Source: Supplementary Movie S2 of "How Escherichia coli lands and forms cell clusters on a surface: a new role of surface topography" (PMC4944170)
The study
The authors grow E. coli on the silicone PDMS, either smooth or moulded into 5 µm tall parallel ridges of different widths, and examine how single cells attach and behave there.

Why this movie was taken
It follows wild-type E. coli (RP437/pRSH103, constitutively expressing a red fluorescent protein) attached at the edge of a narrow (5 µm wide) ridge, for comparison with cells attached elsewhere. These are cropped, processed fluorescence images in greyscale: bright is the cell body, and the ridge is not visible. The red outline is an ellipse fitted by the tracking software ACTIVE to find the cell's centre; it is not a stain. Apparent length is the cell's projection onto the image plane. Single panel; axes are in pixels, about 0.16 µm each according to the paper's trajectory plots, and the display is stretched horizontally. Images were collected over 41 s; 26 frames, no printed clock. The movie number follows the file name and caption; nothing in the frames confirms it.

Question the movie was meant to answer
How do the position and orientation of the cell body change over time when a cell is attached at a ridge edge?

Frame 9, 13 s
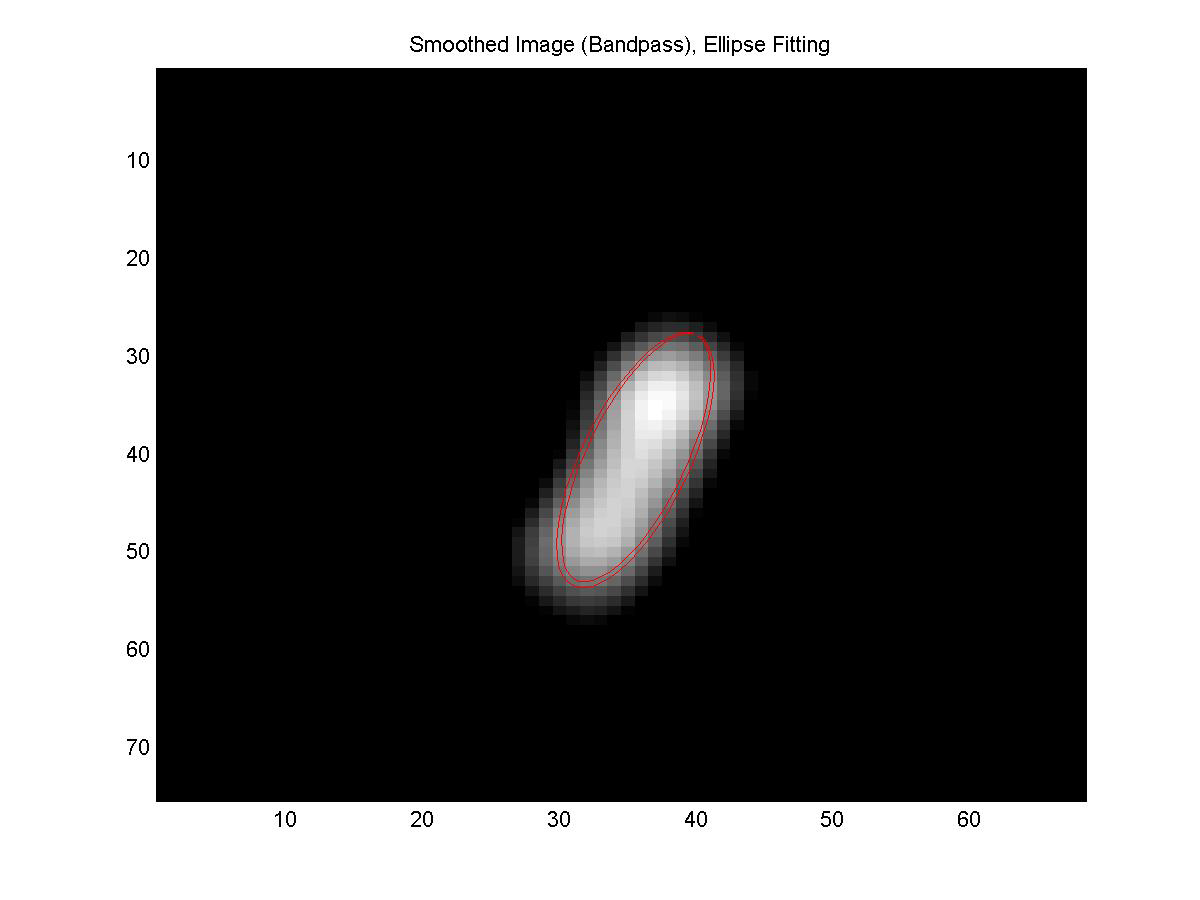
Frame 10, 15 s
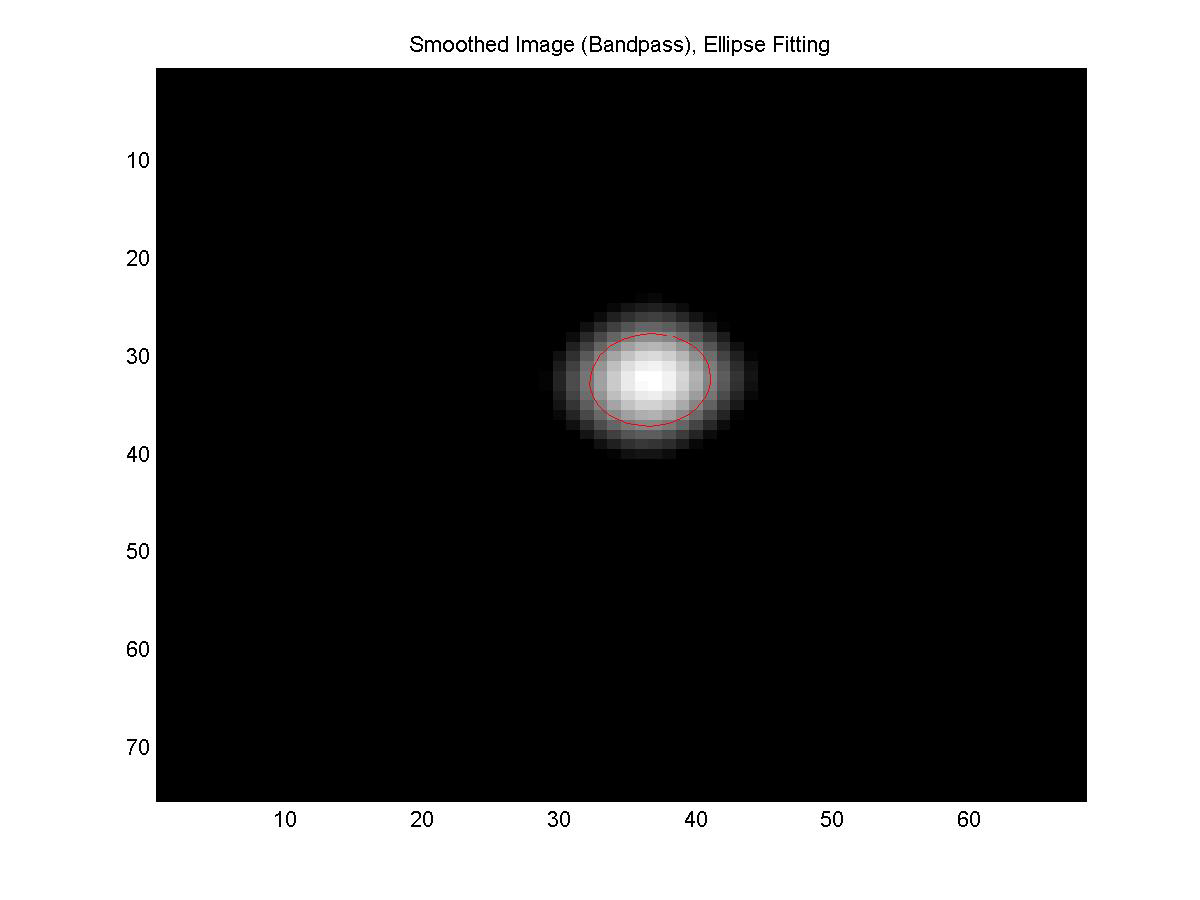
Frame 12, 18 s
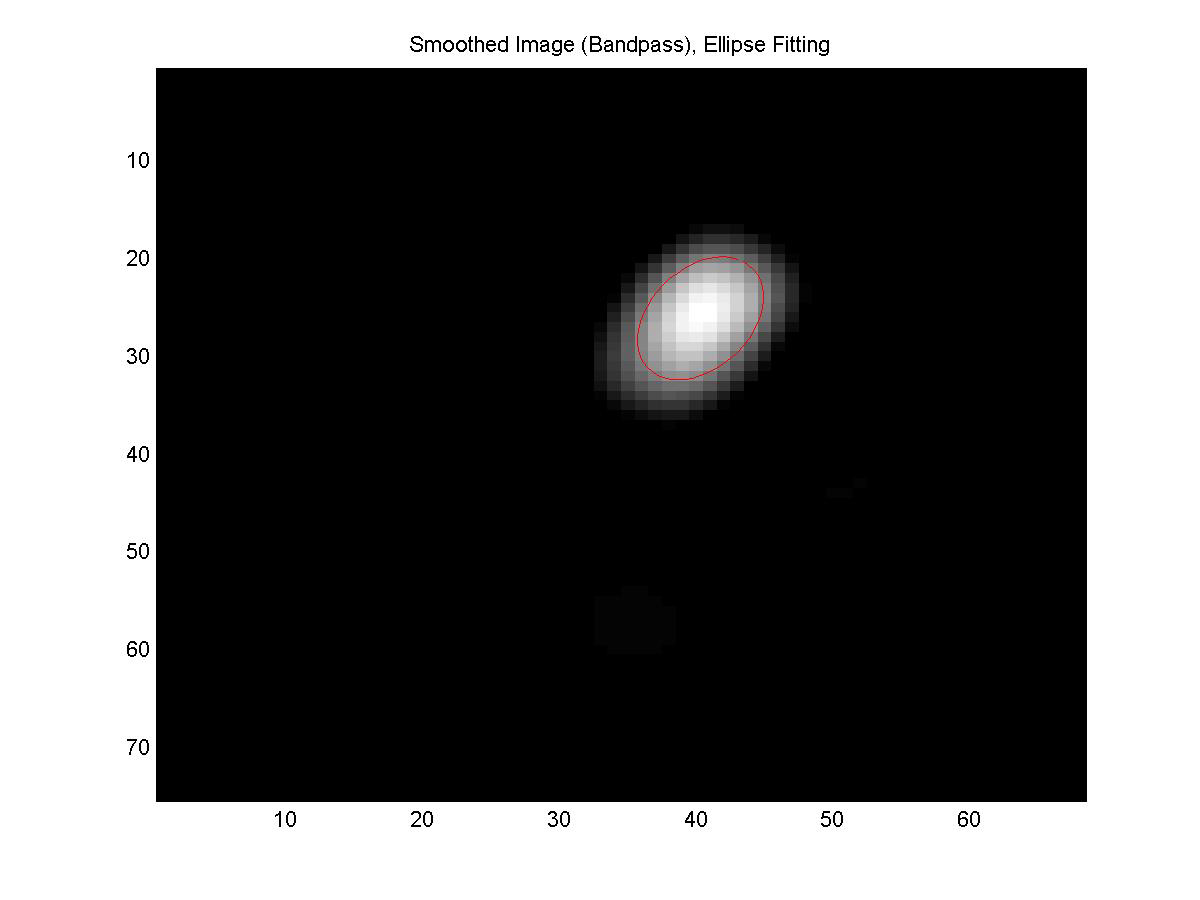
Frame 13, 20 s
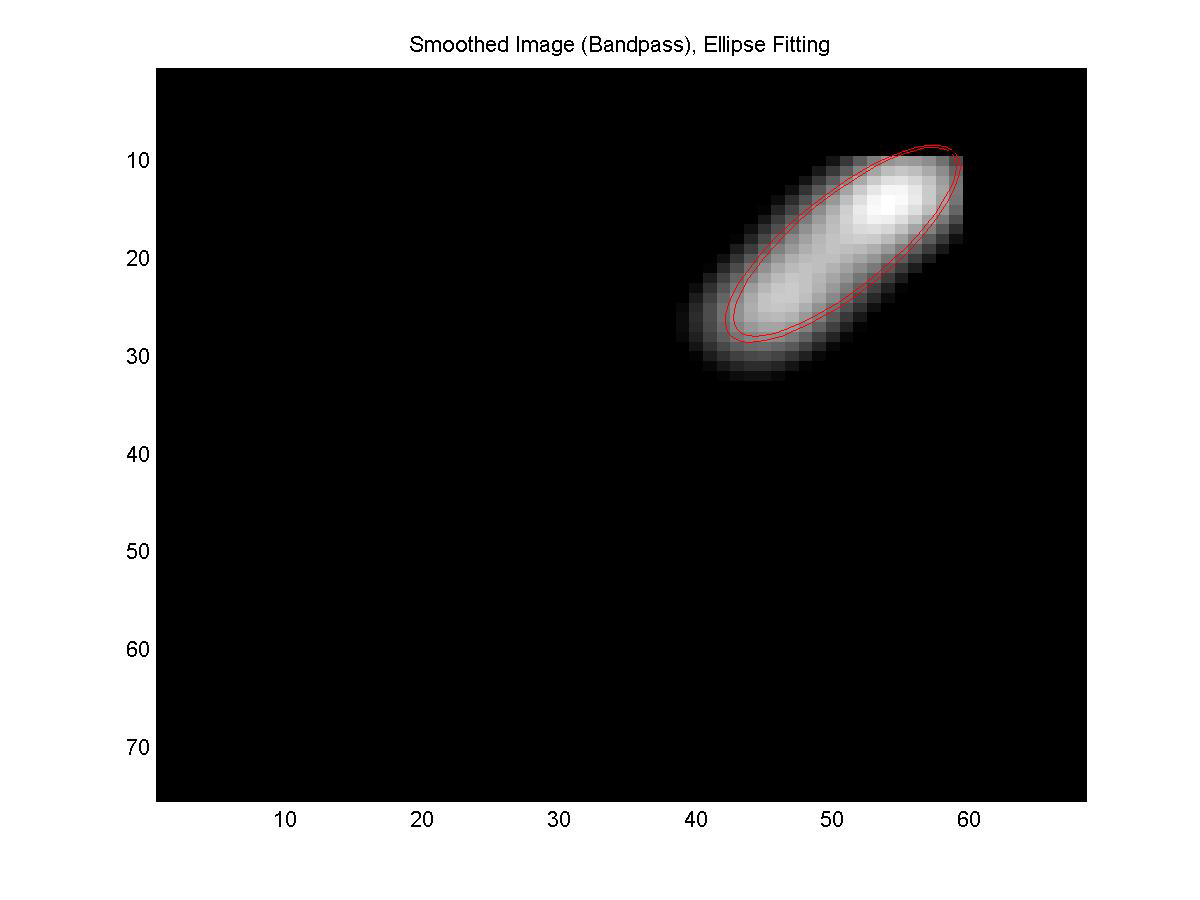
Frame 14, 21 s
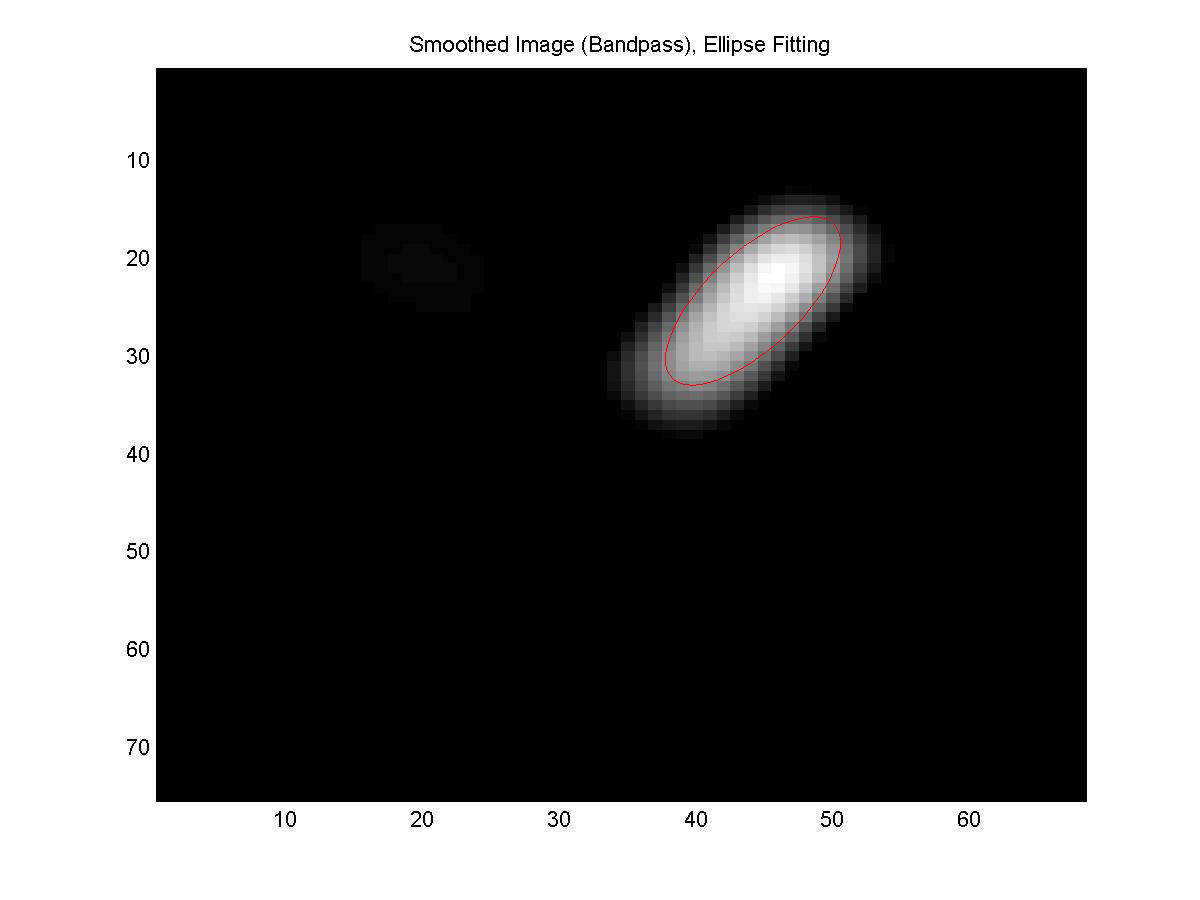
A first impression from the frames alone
Out-and-back somersault over one pole may explain the largest excursion. Seen: at 13 s the cell lies on one side of its brighter, near pole. At 15-18 s it is a short spot around that pole's location. At 20 s it lies on the opposite side along nearly the same line, with its trailing end only about 0.3 µm from where the near pole was at 13 s. It is near upright again at 23-25 s and by 28 s is back on the original side. A pivot at the 13 s pole position gives centre distances of about 2.2, 1.0, 0.3, 0.4 and 2.1 µm at 13, 15, 16, 18 and 20 s, close to what a rod of 4.5 µm passing through vertical should give, except at 15 s. Inference: the same pole could stay held throughout. That would explain why the bright-side end looked held at 15 s and the dim-side end at 23 s. It needs a hinge free through about 180° in a vertical plane, plausible at an edge. The return requires the pivot to shift or flex by roughly 1 µm.

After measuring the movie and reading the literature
Edge-held bacterium swings across its attachment point
Once in a 41-second movie, one bacterium held near an end at a ridge edge stood up steeply, lay down on the opposite side of its attachment point and came back, most simply because it was rotating on the side of the ridge, although which end was held could not be tested.

The test that matters most cannot be run: the poles carry no mark, so the movie cannot show that the same end stays held. What follows concerns one excursion, in one cell.

A rod held by one end on a flat floor can only sweep round like a clock hand. On the side of a ridge it can also swing up and over. At 13 s this cell lies nearly flat to the lower left of its upper end. Its projected length then drops to 0.9-2.0 um out of about 4.2. At 20 s it lies nearly flat on the opposite side, and it returns through steep frames at 23-25 s. The centre is across the attachment point in 6 of 26 frames, all consecutive. The lower end at 20 s is 0.6 um from the upper end at 13 s. A single point fits frames 9-18 to 0.60 um if the drawn end switches, against 1.7-1.8 um otherwise. Without the clipped 20 s frame the figures are 0.47 against 1.3-1.75 um, and shuffled data are worse (p = 0.0015). The same test finds a held end in the control movie. So the observation stands.

The likely explanation is ordinary. The centres form a narrow line, while the control on a wide ridge top makes a round cloud and is strongly shortened in 0 of 124 frames. That is what a tethered rotor on a steep wall looks like from above. The paper already reports 0-90 degree tilts for such cells, and Fig. 4h plots centres on both sides of the tether point, though I could not show that it is this cell. Its angle measure cannot tell one side of vertical from the other, so only the ordered swing is left as new.

Several measurements count against one fixed pole. The held end is the brighter in 14 of 20 frames outside the excursion but in 2 of 6 inside it. A pivot estimated from the other frames misses the nearest end by up to 1.66 um, falls beyond the body in frames 11-13 and inside it in frame 9. Focus, clipping and a flexible tether could explain these, but so could exchange of the poles, which fits the positions equally well. Frames are 1.6 s apart.

I put rotation about one flexible polar tether at about 55%, and exchange or tilted passage at 30%. Cause, support and tether are inferred. A marked pole filmed fast, with the ridge visible, would decide.

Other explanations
1. Exchange of the held pole, or tilted lengthwise passage (about 0.3, raised after the last checks). For: positions fit equally well; the brightness count (14 of 20 outside, 2 of 6 inside); in frame 9, just before crossing, the independent pivot falls inside the body (0.72 along); E. coli has many flagella. Against: the upper end is brighter in 18 of 26 frames and dimmer in 8, so brightness is not a stable pole label; no frame from 10 to 18 has that pivot at mid-body (between 0.25 and 0.75); a flat slide is excluded at frames 10-12 (lengths 0.87-1.99 um).
2. Sideways swing between frames, without passing over vertical (about 0.1). For: frames are 1.6 s apart. Against: ordered positions, steep frames on both crossings, and only 1 of 26 centres on the left flank of the line and none on the right (45-degree bins). In S1 the azimuth changes by a median 27 deg per frame, and by more than 135 deg in 0.8% of steps, but that is a different cell.
3. Detachment and recapture, or another cell (about 0.05). For: a single step reaches 2.3 um. Against: one cell in every frame, returning to the same site.
4. Processing artefact: clipping and per-frame contrast affect frame 13 and brightness, but frame 14 is unclipped and on the same side, and the fit survives removal of frame 13.

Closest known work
Nearest paper opened: the source, PMC4944170. Same: sidewall or edge tethering of E. coli, one-pole contact, 0-90 deg tilts, centres on both sides of a tether point. Left as new: the frame order of one excursion and the end-switch fit, for 1 event in 1 cell.
PMC6855561 (opened, passages only): P. aeruginosa tethered on an antibody-coated flat slide, spinning then lying down. The passages read contain no ridge and no flip.
Source reference 43, known only through the source text: P. aeruginosa rotates at 0-90 deg to a flat surface because of hook flexibility. PMC4843677 and PMC3072661 were tried and are not in the open collection.
PMC6874566, PMC9133114, PMC6126814: search openings only, not opened; they call the hook a flexible universal joint, which makes a wide hinge unsurprising.

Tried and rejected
Upper end, lower end or centre as the stationary point in frames 9-18 (1.68-1.83 um rms; 1.29-1.75 without frame 13). End brightness as a pole label (upper end brighter in 18 of 26 frames, confounded with focus and contrast scaling). Using the switching-end fit to tell a held pole from exchanged poles: it cannot. Matching Fig. 4i to the movie with shifts and reversal (best r = 0.51 of 20 trials) and Fig. 4h by scale and shift (rms 1.6 px): not decisive. Literature searches found no report of this flip in titles or openings. A pole marker, fast frames, z data and ridge position are missing from the files.

